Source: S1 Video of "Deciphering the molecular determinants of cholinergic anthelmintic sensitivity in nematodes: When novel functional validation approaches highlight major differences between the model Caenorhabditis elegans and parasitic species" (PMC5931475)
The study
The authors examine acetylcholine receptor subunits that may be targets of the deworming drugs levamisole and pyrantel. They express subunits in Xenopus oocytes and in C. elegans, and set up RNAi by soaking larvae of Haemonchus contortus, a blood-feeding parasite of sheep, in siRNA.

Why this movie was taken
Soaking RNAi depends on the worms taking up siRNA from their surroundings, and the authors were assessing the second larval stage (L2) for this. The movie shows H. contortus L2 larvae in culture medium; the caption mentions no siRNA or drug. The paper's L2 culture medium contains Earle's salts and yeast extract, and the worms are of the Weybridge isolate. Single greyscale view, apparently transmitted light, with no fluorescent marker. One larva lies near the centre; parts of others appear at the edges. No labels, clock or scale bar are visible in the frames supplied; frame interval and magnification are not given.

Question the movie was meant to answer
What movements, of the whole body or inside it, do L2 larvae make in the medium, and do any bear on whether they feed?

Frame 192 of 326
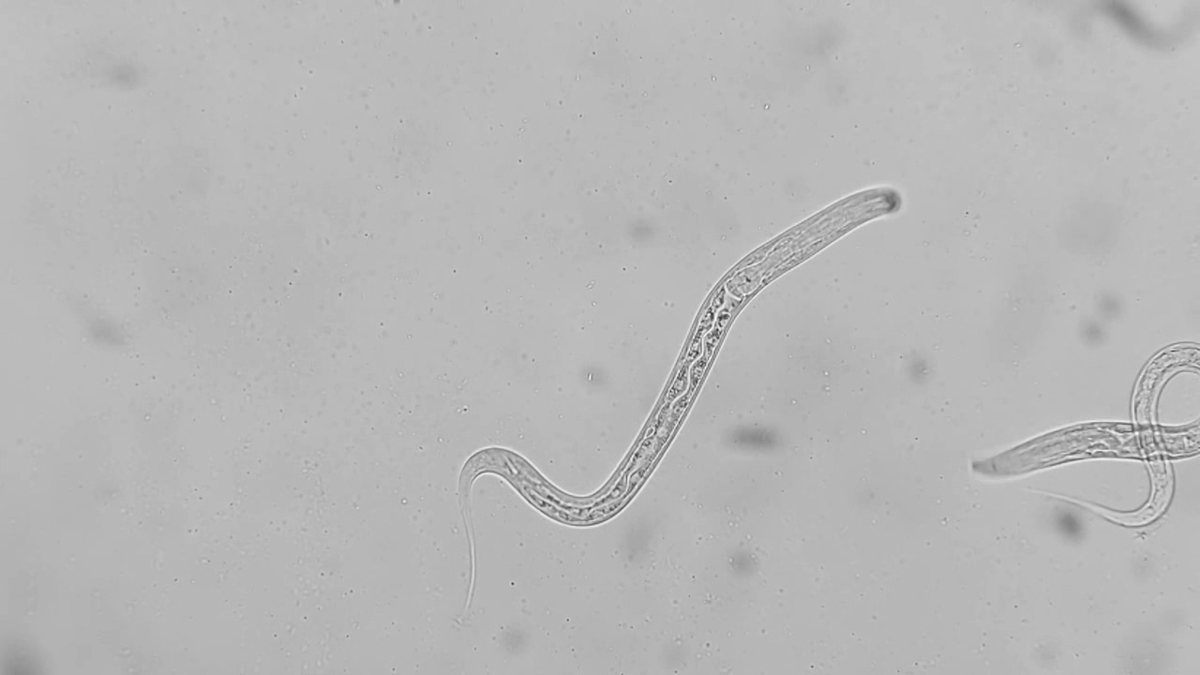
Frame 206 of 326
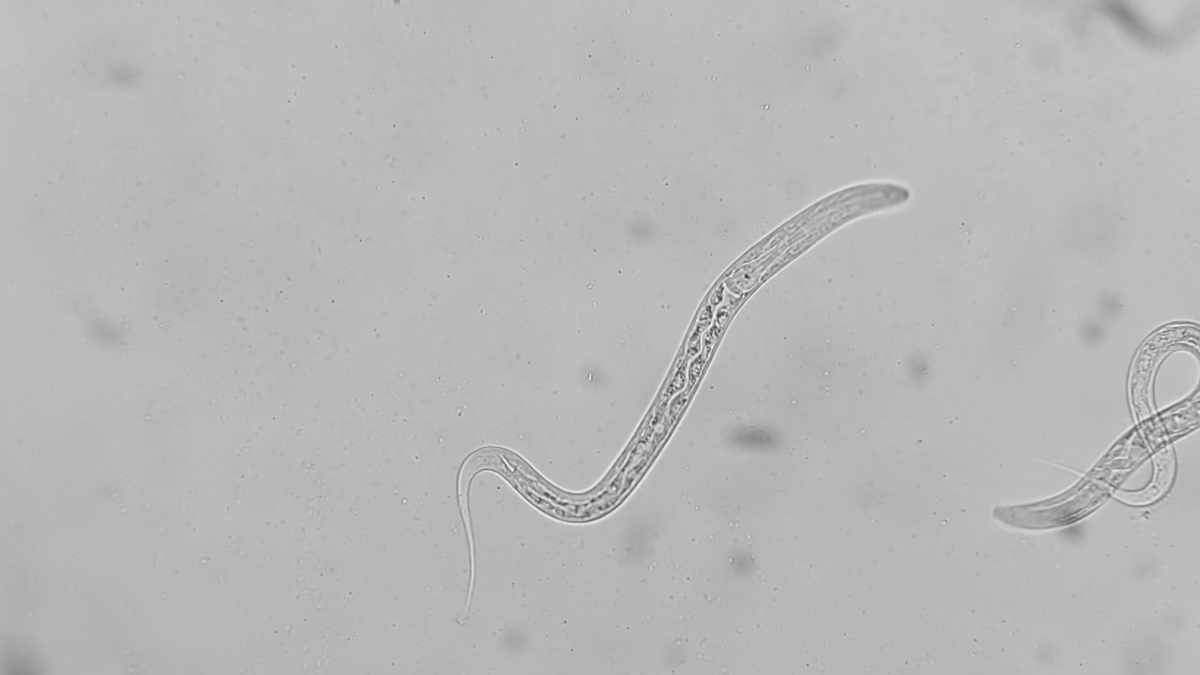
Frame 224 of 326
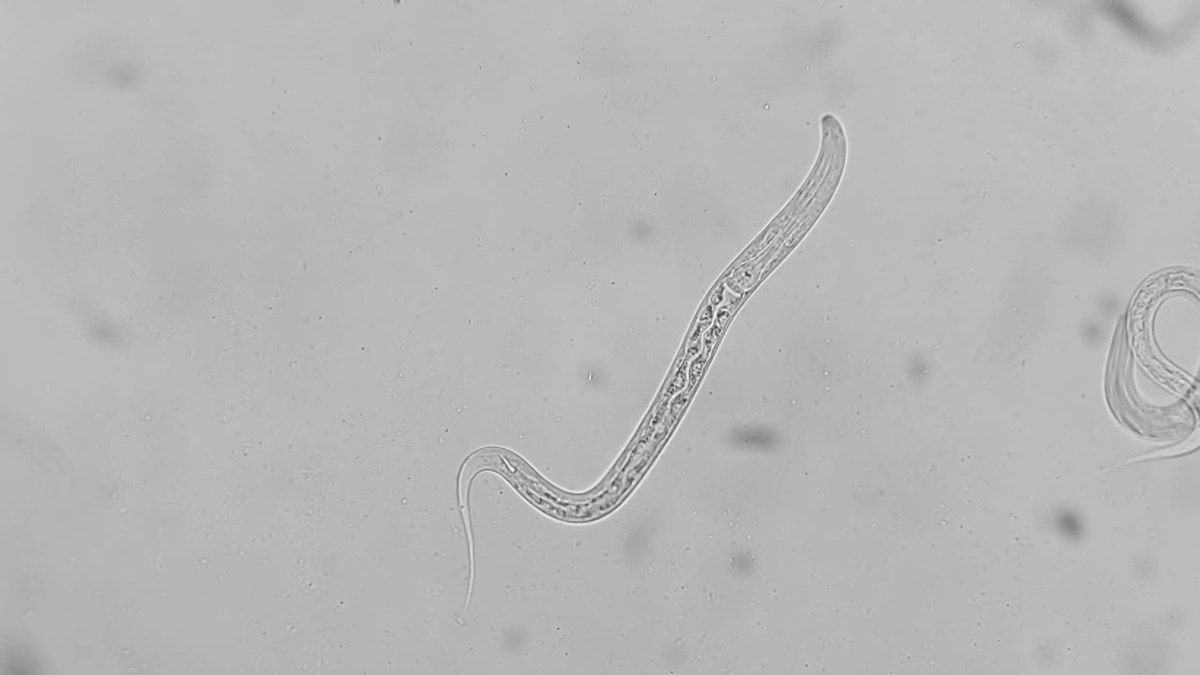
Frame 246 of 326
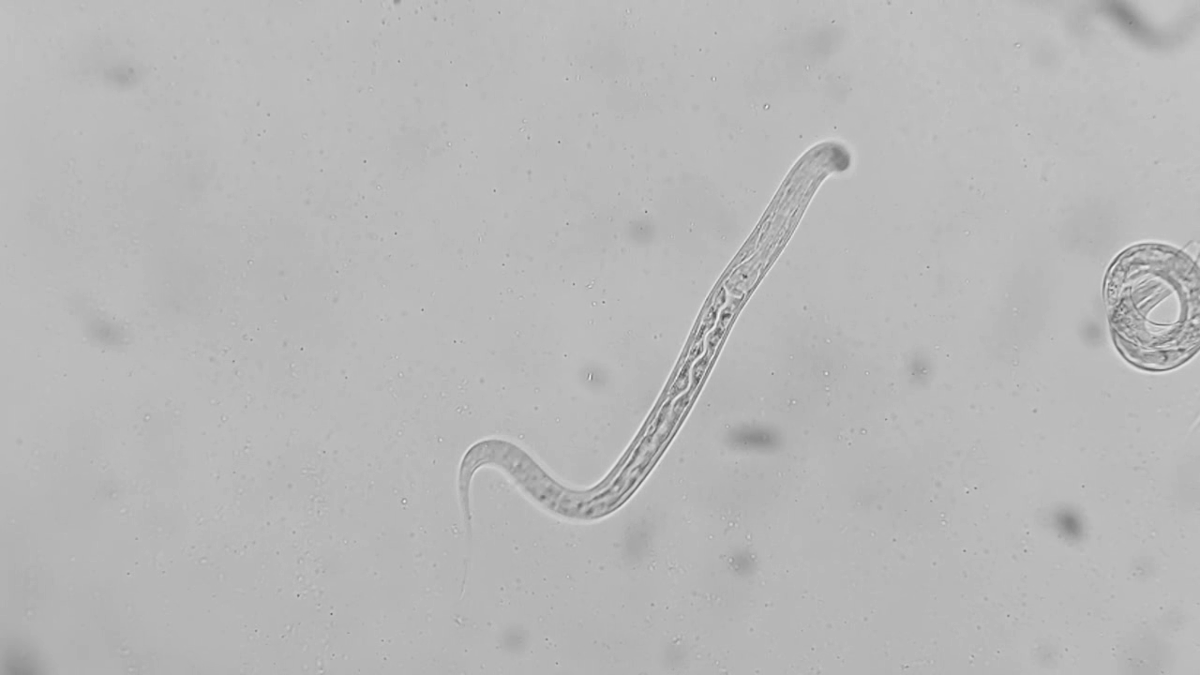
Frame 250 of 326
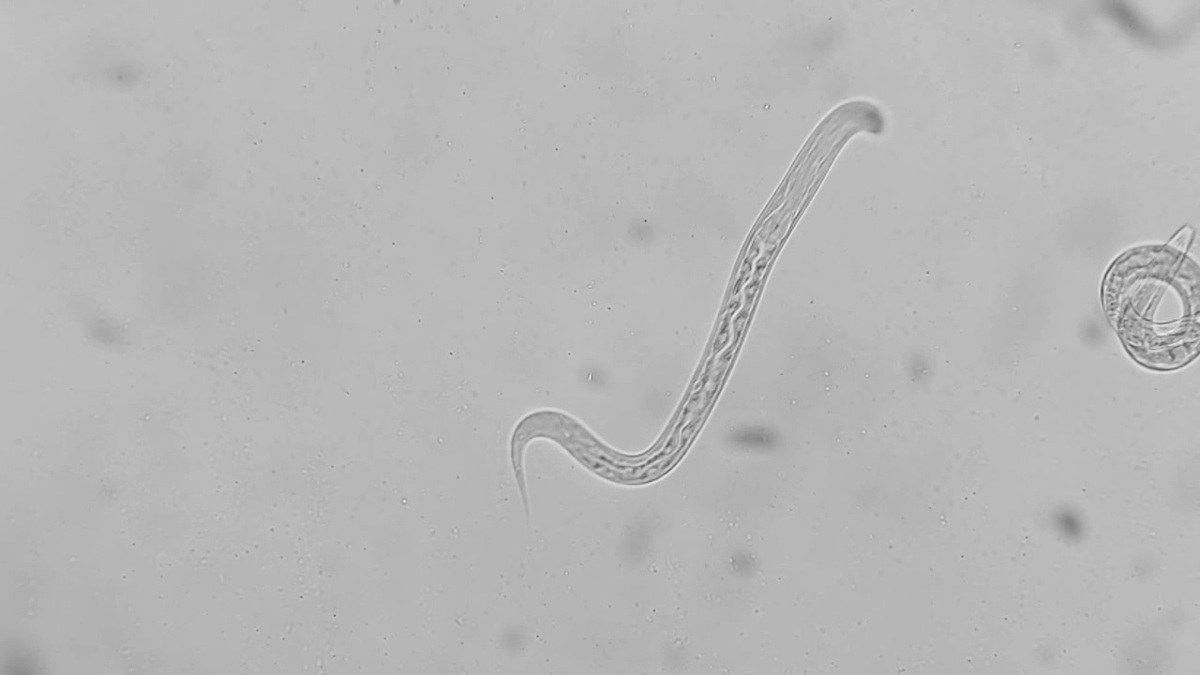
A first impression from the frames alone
Pumping slows gradually before the only whole-body advance, lapses or pauses around it, then speeds up again. The pump frames in the notes give intervals of about six frames to 200, then 7, 7, 6, 7, 8 and 7 up to frame 242. The advance follows at 246-250, where blur hides the valve. One pump comes at 255 and one at 261, then a readable gap of about ten frames to 271. Intervals afterwards shorten to about six and finally four to five. The slowing starts well before the advance, so movement or defocus did not cause it. In C. elegans, feeding rate and locomotor state are known to be linked by modulators such as serotonin. My inference is that this L2 partly switched from stay-and-feed to travel and back. There is only one advance, so coincidence is possible, and intervals are rounded to whole frames.

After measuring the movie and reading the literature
Worm's feeding pump slowed around one forward lunge
In one parasitic worm larva, the throat pump slowed a little before its one fast forward lunge, missed about one beat shortly after it and then recovered, but with a single lunge and similar slow beats elsewhere in the film, a link to travelling is untested.

What matters most comes first: there is 1 lunge in 1 larva, so no test of a link between feeding and travel is possible here, and 0 of 4 companion movies could supply one.

Haemonchus second-stage larvae feed with a muscular pharynx whose terminal-bulb valve opens once per pump. I tracked the bulb of the central larva, rotated it to a fixed view and scored the valve by eye and with a template. The rhythm is clear, usually one pump every 5-7 frames; 53 pumps gave 51 readable intervals.

The first reader's list holds up. From frame 200 intervals are 7, 7, 6, 7, 8 and 7. The larva then lunges, the bulb moving about 64 pixels between 246 and 251, and blur hides the valve at 247-250. Pumps follow at 255, 261 and 271, then intervals shorten to 4-7. The ten-frame gap is real: the valve is closed and visible from 262 to 270. It amounts to about one missed or delayed pump. The 13 frames across the lunge leave room for one hidden pump, so no pause during the lunge is claimed.

The whole film changes the picture. Mean interval is 6.1 frames early, 4.9 at 60-104, about 5.6 to frame 200, 6.9 at 200-242 and 5.6 after 271. Slowing is therefore a drift that begins long before the lunge, while the bulb stays within about 6 pixels along the body axis. Intervals of 7 and 8 frames also occur at 11-18 and 47-55 with no lunge. The pre-lunge stretch is not distinguishable from the film's opening (p=0.13) and is only in the top 11% of windows.

Some measurements go against my reading. Of the 7 intervals of 7 frames or more, 5 lie in 200-278, and 200-271 is the slowest such window, though chosen after the fact. The lunge is not the only translation: the larva creeps forward at 25-50 and back at 57-110, and pumps are slower with forward motion (rho 0.44). Drift inflates that p value, and absolute speed gives the opposite sign (rho -0.31).

I favour wandering of pump rate plus one skipped pump (about 55%; inference), over feed-travel coupling (25%) or a mechanical effect of coiling (15%). Serotonin is untested.

The paper labels this movie pharyngeal pumping and shows labelled siRNA in the gut; I found no rates there. The nearest opened paper already measures pumping with velocity in C. elegans. What is left as new is one interval trace.

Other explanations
(a) Coupling of feeding to travel, about 25%; cause untested. For: slowing precedes and recovery follows the lunge; slow intervals cluster there (5 of 9 against 2 of 42); interval also rises with signed forward bulb motion (rho 0.44, p=0.004 at 11-242; rho 0.64, p=0.004 at 11-110). Against: n=1 lunge; serial drift (lag-1 correlation 0.30) inflates these p values; interval falls with absolute bulb speed (rho -0.31, p=0.05); most of the slowing occurs without travel; bending mixes into bulb motion. Serotonin: no test in this film.
(b) Mechanical or motor effect of the lunge or head coiling delaying one pump, about 15%. For: the 10-frame gap comes while the head coils back. Against: pumping runs at 4-7 frames in a similar head bend at 278-321; it cannot explain slowing before the lunge.
(c) Scoring or recording artefact (missed pump, defocus, dropped frame), under 5% for the 262-270 gap. The valve is readable and closed. Frame differences peak about every 5 frames, which fits codec refresh or rate conversion; a dropped frame would shorten intervals but could hide a very brief pump. One hidden pump at 247-250 is likely, so no pause during the lunge is claimed.

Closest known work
Nearest opened: PMC9462848 (passages by search words): PharaGlow measures pumping and velocity jointly in freely crawling C. elegans, larvae included, calls pumping stochastic and finds sub-populations of speed and pumping in briefly starved worms. Same: pump rate read with locomotion. Differs: species, population level, no lunge-aligned trace in the passages read. Left as new: only a pump-interval trace from one H. contortus L2.
PMC7347390 (passages): brightfield grinder tracking and motor programs by locomotor state in adult C. elegans. PMC5296638 (passages): C. elegans pumping has fast bursts, intermediate intervals and long pauses, with serotonin dependence; no lunges in the passages read. PMC5196495 (passages): electrical pumping records in host-stage hookworm and Ascaris larvae, often erratic in activated L3; different stage and species. Not opened: PMC10973875 (abstract opening; pumping drops after touch in C. elegans), PMC3338501 (abstract opening; pumping and locomotion in Pristionchus). No H. contortus L2 pump-interval record appeared in the searches.

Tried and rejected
The first tracker was lost during the lunge and was re-seeded at frame 251. The early open-valve template fails after the lunge because the valve's appearance in the tracked view changed; a late template was added, so the two parts are scored with different templates. One script failed and was rerun. Missed pump within 262-270: rejected on raw frames. Duplicate frames as cause of the gap: rejected. A pause at 247-250: unreadable, not claimed. Replication in S2-S5 and a neighbour: not possible on what was viewed. Gut displacement during 247-250 is unreliable because of blur; bulb positions before and after are used. Not run: blind re-scoring, and a drift-corrected test of interval against bulb motion.

